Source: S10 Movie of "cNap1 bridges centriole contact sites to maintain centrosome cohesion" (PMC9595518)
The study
The author examines the physical properties of cNap1, a protein normally found at the proximal ends of centrioles, using live imaging, expansion microscopy and constructs that target cNap1 to other organelles, including lysosomes.

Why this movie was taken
It is the untransfected control for a companion movie of cells expressing cNap1 targeted to lysosomes (lyso-cNap1). The cell is a live human U2OS cell with no introduced construct, imaged at 37°C. Green is LysoTracker, a dye used to mark lysosomes (LysoTracker-positive vesicles) and kept in the medium during imaging; blue is Hoechst 33342, which labels DNA and so shows the nucleus. There is a single panel, showing one Airyscan confocal z-slice, so vesicles can enter or leave the plane of focus. Frames are 2 s apart; the file has 201 frames, so about 6 to 7 min in total if every time point is included. No clock is printed. Scale bar 3 µm.

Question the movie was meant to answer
How are LysoTracker-positive vesicles arranged in an untransfected cell, and how, if at all, do they move over seconds to minutes?

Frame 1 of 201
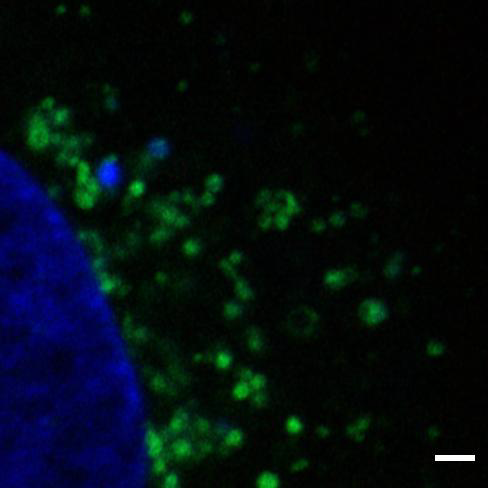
This U2OS cell is untransfected, so its lysosomes carry no targeted cNap1 and show the baseline for the lyso-cNap1 companion movie. LysoTracker, a weak base, becomes trapped where the V-ATPase has acidified the lumen, so it reports acidic late endosomes and lysosomes, not one protein. In other work, dynein carries these organelles along microtubules toward the cell centre and kinesins carry them outward (PMC9452499), while membrane contacts and actin can hold them in place; they also touch, fuse and divide. The test is whether vesicles without the construct stay independent and mobile, or stick together on their own.

At the start the lysosomes are most crowded beside the Hoechst-stained nucleus and thin out toward the periphery, a common perinuclear distribution. Many sit alone, but several form groups, including a compact rosette of vesicles well away from the nucleus, so clustering by itself does not require lyso-cNap1. One frame cannot show whether neighbours are attached or merely close. Most are about 1 µm across; one dim vesicle, about 2 µm across, has signal mainly at its rim, perhaps a swollen endolysosome with little dye in its lumen. A few cytoplasmic vesicles also hold Hoechst signal. The brightest stains at least three times as strongly as the nucleus, so this basic dye is probably trapped in an acidic compartment, though ingested DNA is possible.

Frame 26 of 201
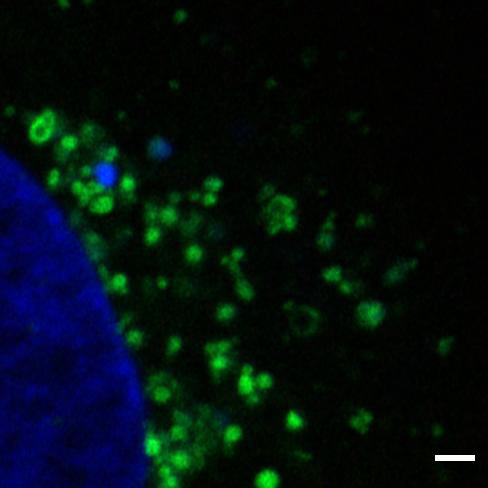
The lysosomes are jostling locally, and most shift by about a micrometre or less in roughly 50 s. Probably opposing dynein and kinesin pulls, crowding and contacts with ER or actin confine them; the movie marks none of these, and short runs could fall between the frames compared.

Groups persist but their members rearrange. The peripheral rosette stays together while its vesicles change places around a ring-like profile, and the lysosomes beside the brightest Hoechst-containing vesicle regroup around it. In contrast, a tight pair farther out separates into two distinct vesicles, and a vesicle beside the lower clusters gains close neighbours. So neighbours in this cell seem loosely associated rather than locked in a rigid array, though some changes may be vesicles crossing the focal plane.

Near the nucleus, a rim-labelled lysosome goes from round to elongated, alongside or merging with a smaller neighbour; one slice cannot show fusion. The large, dim endolysosome barely moves.

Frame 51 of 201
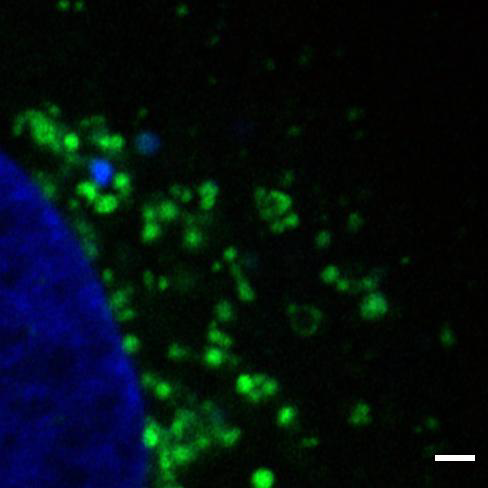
The lysosomes keep rearranging locally over these 50 s or so, with no long-range traffic or progressive clumping evident. Beside the brightest Hoechst-containing vesicle, they pack into a crescent, then loosen into more distinct vesicles while staying nearby. Such persistence with changing spacing suggests weak contacts or shared confinement rather than a rigid link.

Movement also differs between neighbours. A dim peripheral vesicle shifts about 2 µm toward the previously separated pair, while the large, dim endolysosome hardly moves. A small vesicle that has come up to the endolysosome's nuclear-facing rim stays there and blends with its outline, so docking is likely; one slice cannot show fusion. The paler Hoechst-containing vesicle drifts about 1 µm toward the perinuclear group, perhaps by slow or frequently interrupted dynein transport, although passive cytoplasmic flow is possible. In the lower clusters, groups stretch into short chains, while the peripheral rosette persists and deforms.

The rim-labelled lysosome's hollow profile fades, partly reappears and blurs again, so changing focus or tilt is at least as likely as the merging I suggested earlier.

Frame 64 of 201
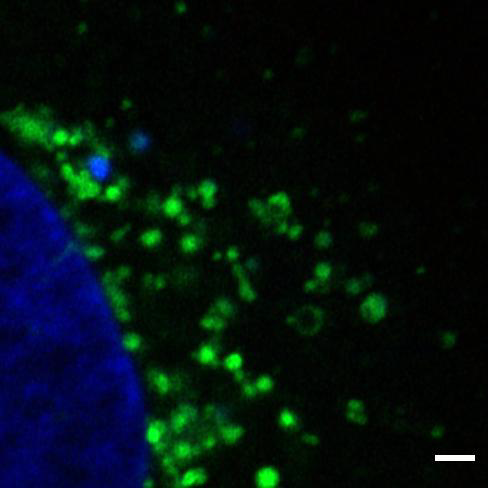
The lysosomes now show directed runs within their local jostling. In the lower part of the field, a bright lysosome holds its place in a compact group for about 18 s, then leaves over roughly 8 s, travelling nearly 2 µm toward another cluster. Two former neighbours stay behind, but a small vesicle trails after it. Such a pause and run probably reflects a motor engaging a microtubule; most contacts in the group gave way, while the small vesicle may be weakly towed.

A small bright vesicle comes into view at the nuclear edge and makes one of the longest journeys so far. It covers about 2 µm in 4 s, pauses for some 6 s, then runs a further 4 µm or so in 6 s and stops, dimmer, beside lysosomes farther along the edge. After it has gone, a thin LysoTracker-positive thread grows from a different, dim lysosome at the edge and lengthens to about 2 µm across the Hoechst-stained area. This is probably a lysosomal tubule drawn out by a motor above or below the nucleus or in a groove of its envelope.

Beside the brightest Hoechst-containing vesicle, the lysosomes pack tightly again and one remains distinct. The peripheral rosette and the large, dim endolysosome stay nearly in place.

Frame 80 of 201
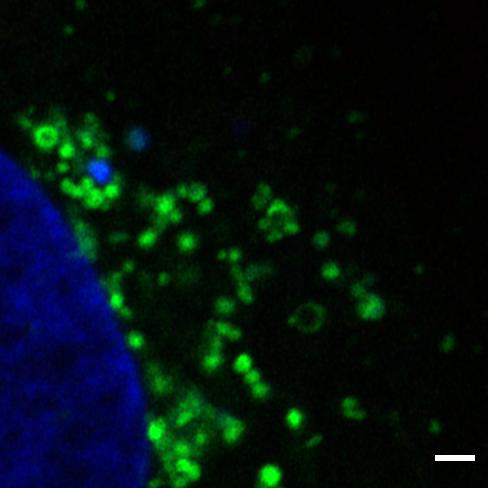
Lysosome contacts in this untransfected cell form and break within seconds. The bright lysosome that had just left its group carries on for about 1.3 µm in roughly 6 s until it reaches another lysosome, with the small vesicle still close behind. It stays pressed against its new neighbour for about 20 s, then separates and returns to its old neighbours as the end of a short chain; the small vesicle drops back to them earlier. The two larger lysosomes stay distinct, so full fusion is unlikely. Brief content exchange can't be excluded. The out-and-back path suggests motor pulling in alternating directions, with contacts too weak to resist it.

The peripheral rosette loosens around its ring-like centre as one member shifts outward, and a dim peripheral vesicle moves about 1.6 µm inward. At the upper edge of the perinuclear group, a sharp rim-labelled lysosome about 2 µm across emerges from a blurred mass within 6 s, which favours a focal change over new swelling. The thread over the nucleus fades, either retracting or leaving the slice. The dim endolysosome stays put.

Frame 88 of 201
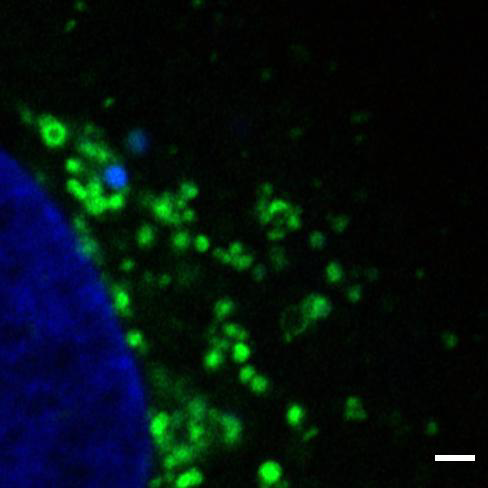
Lysosomes in this cell can run fast and seem to displace what they meet. At the periphery, a large bright lysosome leaves its small neighbours and runs about 3 µm inward in roughly 6 s, probably pulled by dynein. It slows as it reaches the large, dim endolysosome and creeps on. That endolysosome, nearly immobile until now, shifts about 1 µm and goes from round to stretched. Its new point lies at the small vesicle already docked on its nuclear-facing rim, so it is probably held or pulled there while its other side is pushed. Its lumen stays dim, giving no sign of full fusion.

Nearer the nucleus, an elongated, dumbbell-like profile that had kept a length of nearly 5 µm since the start draws up to about 3.4 µm within 6 s, as a retracting tubule or closing chain would. A lysosome drops out of another group, covers nearly 2 µm in about 2 s, then stalls. For roughly 8 s a thin LysoTracker-positive strand joins it to the shortened cluster; by the end there is a gap. A tubule giving a transient fusion or tether would fit, but a small vesicle lying between them could look the same. The rosette and nuclear-edge lysosomes change little, so long runs are the exception.

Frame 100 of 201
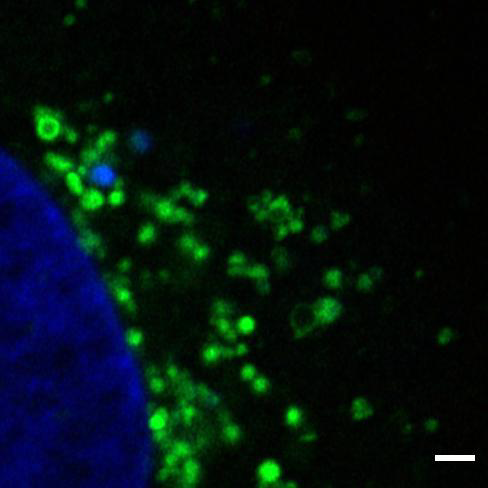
Lysosomes in this cell reverse direction within seconds, as expected if opposing motors share one cargo. In the middle of the field, a bright lysosome drifts nearly 1 µm toward a neighbouring pair, then turns back, runs about 3 µm in roughly 8 s to the other side of its group, and stops. Its path lies roughly parallel to the nuclear edge, so this single run does not tell us whether dynein or a kinesin pulled it.

The large, dim endolysosome and the lysosome that reached it creep about 0.8 µm outward together, and the endolysosome rounds up somewhat. Pushing alone would not explain the endolysosome following outward; a tether is likely, though elastic recoil or shared flow could do it.

Beside the brightest Hoechst-containing vesicle, which moves about 1 µm toward the nucleus, the packed crescent loosens into separate lysosomes over the last 8 s. The peripheral rosette reshapes but persists, so reversible local grouping still fits better than progressive aggregation.

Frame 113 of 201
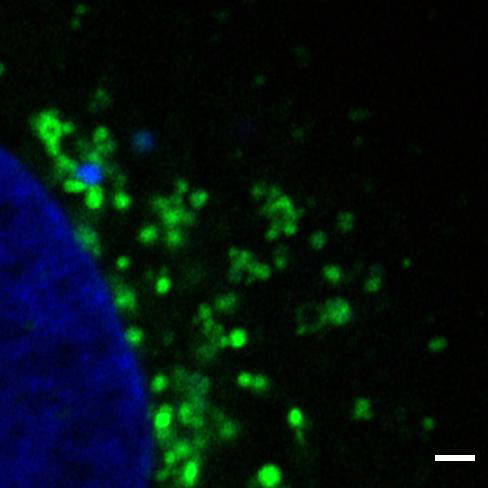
Two touching lysosomes in the middle of the field part onto diverging paths, so their contact gives way when at least one is pulled. The brighter leaves abruptly, covering about 1.6 µm toward the nucleus within one 2-s interval and 2.5 µm within 4 s, then slows and nearly stops after some 3.6 µm in all. Its inward path suggests dynein, although neither microtubules nor the centrosome are marked. Its partner drifts a little over 1 µm, also inward but along a different line, and settles against a neighbouring cluster, so the same separation that dissolves one grouping enlarges another.

The brightest Hoechst-containing vesicle steps about 1 µm toward the nucleus within 4 s, then holds there while nearby lysosomes rearrange. That is faster than steady drift and fits interrupted motor transport.

The large, dim endolysosome and its neighbour creep outward together by a further 0.6 µm or so. This continued shared movement makes tethering more likely than elastic recoil, though shared flow remains possible. The peripheral rosette elongates but stays together.

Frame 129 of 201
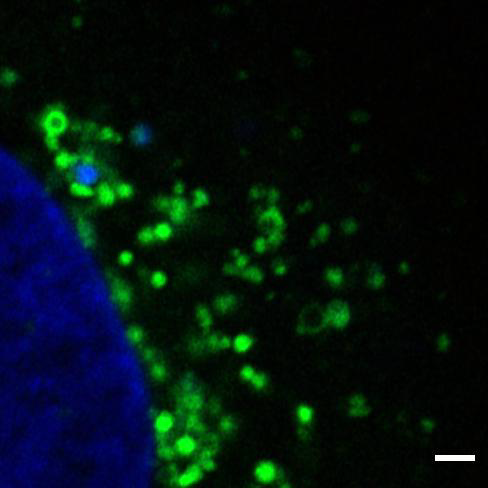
The lysosomes mostly jostle during these 32 s or so, and their groups trade members rather than growing into one mass. In the group nearest the brightest Hoechst-containing vesicle on its outward side, two lysosomes close a gap of roughly 2 µm between centres to about 1.3 µm within 10 s. They then stay pressed together for at least 20 s as separate vesicles. A lysosome that appears to leave the neighbouring cluster is about 1.5 µm away within 6 s, then creeps up to the peripheral rosette. Fast then slow fits a motor run ending in crowding or contact, though focus could mimic part of the departure.

Farther down, the pair next to the lower clusters pivots by about 30° within 10 s yet keeps touching, so contact is stable but allows turning, unlike a locked array.

The dim endolysosome and its neighbour almost stop but remain in contact; their earlier outward creep was therefore intermittent. The lysosome that ran inward stays largely paused, and the brightest Hoechst-containing vesicle also holds its place.

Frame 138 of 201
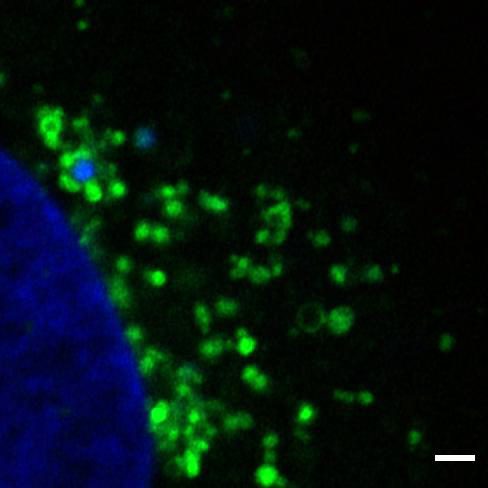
Lysosome transport here alternates between pauses and abrupt steps. A small peripheral lysosome stays put for about 6 s, moves roughly 1.5 µm inward within one 2-s interval, then holds its new place. That speed suits a brief dynein run better than diffusion or drift.

The large, dim endolysosome briefly comes free on both sides. Within one 2-s interval its bright neighbour steps away, the centres going from about 2.1 to 2.7 µm with a dark gap between them, and the small vesicle at its nuclear-facing point separates too. The endolysosome rounds up at once, so its attachments had been deforming an elastic membrane. The gap lasts about 6 s before the neighbour returns, as a slack tether or confinement would allow.

Farther down at the periphery, a compact small group draws out over the last 6 s into a bright body with a thin inward extension, about 3 µm end to end. A motor may be pulling a tubule, but tiny vesicles in a row could look the same.

In the middle, a bright lysosome moves about 1.3 µm away from the neighbouring pair in 6 s, gaining a small vesicle alongside, then drifts back over some 12 s. Around the brightest Hoechst-containing vesicle, lysosomes form a fuller ring but remain distinct. Grouping still appears local and reversible.

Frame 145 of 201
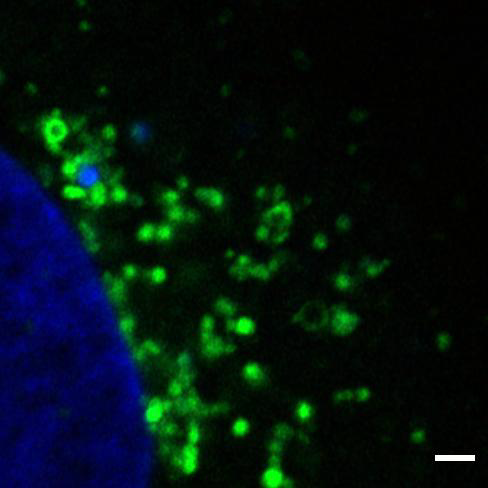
Lysosomes in this cell trade one contact for another within seconds. In the middle of the field, a bright lysosome barely moves for about 4 s, then travels roughly 1.2 µm in one 2-s interval toward another lysosome. It overshoots slightly and settles back by about 0.5 µm. Such a burst suits a motor run, and the recoil could be elastic or an opposing motor pulling. The vesicles it leaves gather into a continuous-looking curved chain, though one slice cannot show fusion.

The large, dim endolysosome regains a small vesicle on its nuclear-facing rim and is drawn to a point there again, so the shape change again depends on that contact. In the last 4 s its bright neighbour parts from it once more, the centres moving from about 2.0 to 2.7 µm with a clear gap and then starting to close. Contact here is recurrent rather than continuous. The thin peripheral extension persists but looks beaded, keeping a row of small vesicles as plausible as a tubule.

Beside the lower cluster, a touching pair gives way to one bright vesicle within seconds, probably through focus or overlap. The rosette and the ring around the brightest Hoechst-containing vesicle persist.

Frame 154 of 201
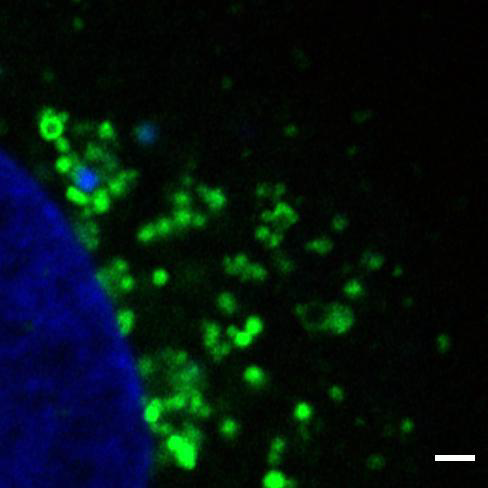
Lysosome groups gain members here by delivery and local closing-up. At the base of the cluster beside the nucleus, a bright lysosome appears at the edge of the field with a second close behind; the first moves nearly 2 µm in about 6 s and both pack against the vesicles already there. Such speed suits motor runs ending on contact.

In the middle of the field, a pair swings against its neighbouring group within about 4 s, making a straight row that lasts at least 14 s. Its beads stay distinguishable, so docking or alignment along a shared track fits better than fusion. Nearby, the bright lysosome that made the earlier burst acquires an equally bright, touching partner within 4 s. The partner brightens first within the adjoining curved chain, about 1 µm or more away, and then moves into contact, so arrival fits better than division.

The thin peripheral extension breaks into two separate short bodies and then one compact vesicle remains, all within about 8 s. This favours a row of small vesicles over a single tubule, although a tubule could have snapped. The endolysosome and its neighbour touch again, and the rosette loosens but persists.

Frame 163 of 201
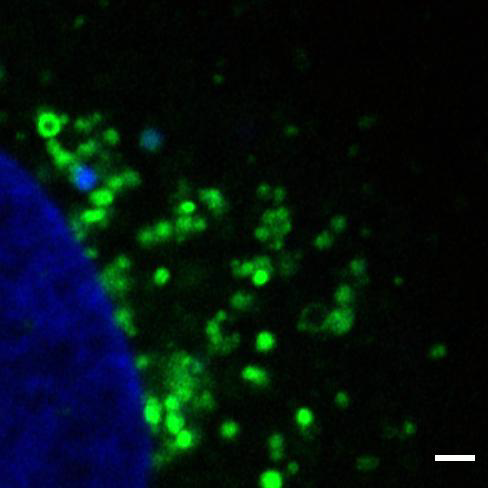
Touching lysosomes part cleanly here, and one then makes one of the longest runs so far. In the middle of the field, the equally bright pair splits over about 4 s. The outer partner shifts about 1.4 µm and slows, while the inner one swings along the far side, passes a dim vesicle without capturing it, turns away from the nucleus and reaches the chain-like cluster, covering about 5 µm in 8 s. The pace and outward final leg suggest kinesin, and the bend a switch between microtubules, neither of which is marked.

At the base of the cluster beside the nucleus, the packed bright mass resolves into a row of three distinct lysosomes, so the recent arrivals had crowded against their neighbours rather than all fusing into one.

Around the brightest Hoechst-containing vesicle, the ring opens on its nuclear side within the last 4 s as an elongated lysosome turns and moves off by about 2 µm. At the periphery, a small lysosome moves inward about 1 µm to touch the endolysosome's bright neighbour. The rosette persists.

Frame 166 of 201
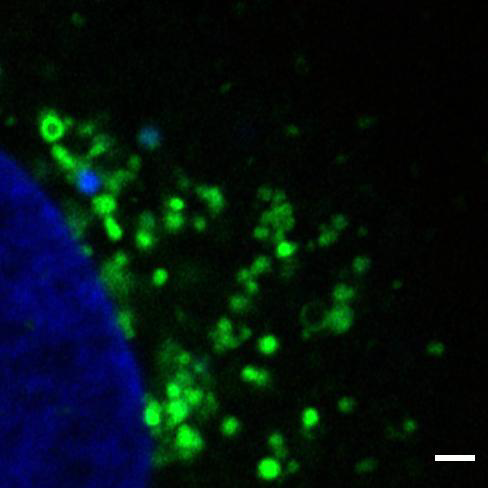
The lysosome that had just run to the chain-like cluster does not stay. It leaves its neighbours and carries on obliquely outward, covering about 2.4 µm in the first 4 s and then slowing as it meets the nuclear-facing side of the peripheral rosette. Further outward travel fits continued kinesin pulling and slowing against other vesicles, though contact here cannot be told from an ordinary pause. The vesicles left behind are not towed along; they regroup into an oblique string.

Nearer the nucleus, the straight row breaks up. It holds for 2 s, then its two innermost lysosomes swing through about 35° within the next 2 s and nearly 60° within 4 s, opening a gap while one of them dims, perhaps by tilting out of focus. The outermost is also left apart. This strengthens docking or alignment over fusion. The elongated lysosome that left the brightest Hoechst-containing vesicle keeps turning and moves another 1.9 µm along and slightly away from the nuclear edge over 6 s.

The endolysosome and its neighbour stay in contact, and the rosette persists with its new arrival alongside.

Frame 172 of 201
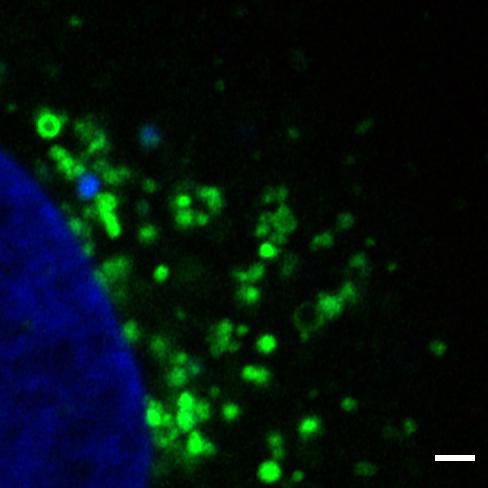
The lysosome that ran out to the rosette now reverses. It holds for about 4 s, steps roughly 1.3 µm back toward the nucleus within one 2-s interval, then stops again. Just before the step a faint LysoTracker strand reaches toward it from a lysosome farther out, and afterwards that link is gone; a thin tubule may have pulled free, though a small vesicle between them could look the same. An inward motor pull, probably dynein, fits the step better than drift, and the retreat shows that meeting the rosette did not trap it.

In that same interval the string it had left behind splits. Its middle vesicle closes on the inner one, and within another 2 s they appear as one compact body, through overlap or fusion.

Nearby, a pair shifts about 0.6 µm and, with its neighbours, forms an open ring. The gap within the cluster beside the nucleus stays open but shifts.

The endolysosome's bright neighbour swings partway around it, about 1 µm, at nearly constant spacing, suggesting a contact that can pivot or slide. Grouping therefore remains local and reversible.

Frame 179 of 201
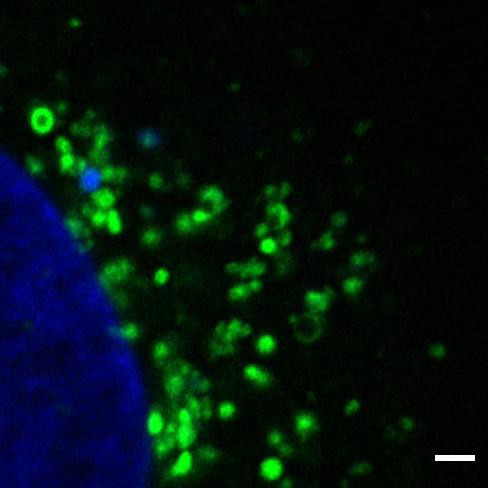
Lysosomes here keep changing partners, and one contact gives way while another holds. The endolysosome's bright neighbour pivots about 40° around it, still touching. Over the same interval it loses its outer companion, the gap opening within about 4 s and the centres ending nearly 3 µm apart. The endolysosome's pointed end, where a small vesicle sits, moves round the rim in the opposite sense to the bright neighbour, and the profile rounds up. The contacts therefore seem to slide independently over a soft membrane rather than turn with the whole organelle.

In the open ring, a bright lysosome steps nearly 1 µm inward within 2 s, returns over several seconds, then jumps about 1 µm into line with its neighbours, closing the ring into a beaded chain. This reversal fits opposing motors, although none is marked.

Two compact bodies, one beside the brightest Hoechst-containing vesicle and one below the rosette, resolve into separate vesicles, favouring close packing over fusion, though focus may contribute. At the base of the nuclear cluster, a bright lysosome draws away from a dimmer neighbour. The rosette opens around its centre but persists.

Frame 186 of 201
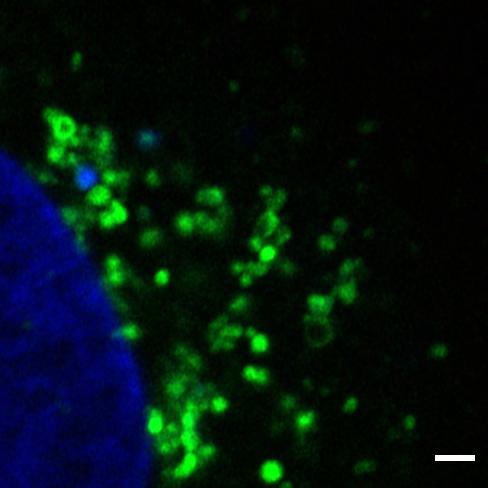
The large rim-labelled lysosome at the upper edge of the perinuclear group is pulled into that group. It creeps about 0.8 µm over 8 s, hovers, then steps just over 1 µm within the last 2 s, roughly along the nuclear edge, and packs against its neighbours. Slow then abrupt motion fits a motor engaging. Its hollow profile survives the contact, so docking is likelier than full fusion. In the same 2 s, a small outlying vesicle, probably the same one throughout, runs nearly 3 µm toward the group, as a dynein run would.

Elsewhere the grouping still reverses. The beaded chain reopens into an arc as its bright middle vesicle dims, partly perhaps by leaving focus. Below the rosette, a pair splits: one lysosome is left between two clusters, while the other appears to join the row above. The outer companion that had parted from the endolysosome's bright neighbour returns to touch it within 4 s, so even a broken contact can re-form. It then eases back to just over 2 µm between centres, with a thin LysoTracker-positive strand still bridging the space, which suggests a stretched tubule or tether. The rosette persists.

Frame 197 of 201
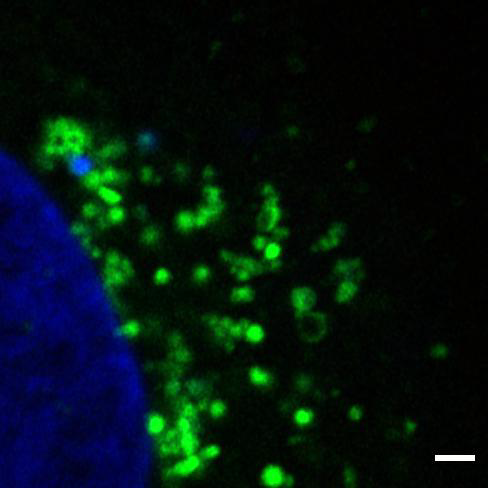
A group of lysosomes beside the nucleus shifts as a unit while its members rearrange. The large rim-labelled lysosome travels about 2 µm in 8 s toward the brightest Hoechst-containing vesicle, then reverses. From then on both move about 1 µm back, keeping roughly 2 µm between centres, and the lysosomes on the vesicle's far side follow. Nearby lysosomes and the paler Hoechst vesicle barely move, so this isn't whole-cell drift; one motor-pulled member towing others through contacts would fit, as would local flow. The group isn't rigid: a compact bright body within it resolves into an elongated and a round lysosome.

The endolysosome's bright neighbour moves over 1 µm inward, still touching it, while the outer companion stays behind, so the re-formed contact breaks again. The endolysosome rounds up.

In the middle of the field, the arc's vesicles close into a J-shaped row. Nearby, a lysosome brightens in place over about 12 s, probably by entering the focal plane.

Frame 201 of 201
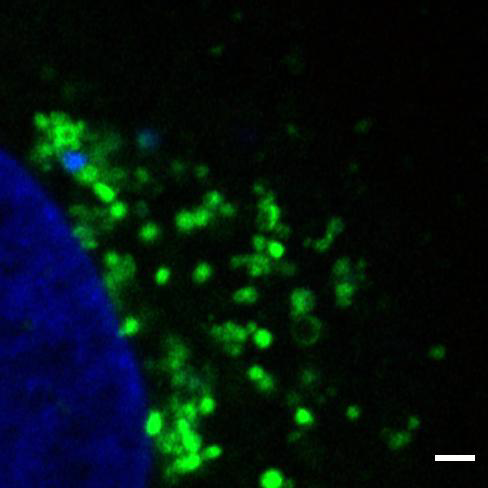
The movie closes with lysosomes still mobile and exchanging contacts. At the lower periphery, a dim lysosome runs nearly 5 µm obliquely outward in about 8 s, slowing midway and then covering about 2 µm in the last 2 s. It ends near a small outlying vesicle. The speed and direction suggest kinesin with a brief stall, although no motor or track is marked.

Below the middle clusters, an elongated bright body resolves within 4 s into two lysosomes that then pivot about 35° while touching. Two bodies were already separable there shortly before, so unpacking of an overlapping pair fits better than division. A bright lysosome nearby shifts about 0.8 µm from its cluster, with a small vesicle still lying between them.

Beside the nucleus, the brightest Hoechst-containing vesicle and its elongated neighbour move together another 0.5 µm or so, consistent with loose coupling. The rosette and the endolysosome's contact persist. Over the whole movie, this untransfected cell shows lasting local groups, but their members turn, separate and run independently, without progressive aggregation into one mass. LysoTracker signal climbs by about 60% meanwhile while nuclear Hoechst stays level, probably because dye in the medium keeps accumulating, so brightening alone does not show fusion or acidification.

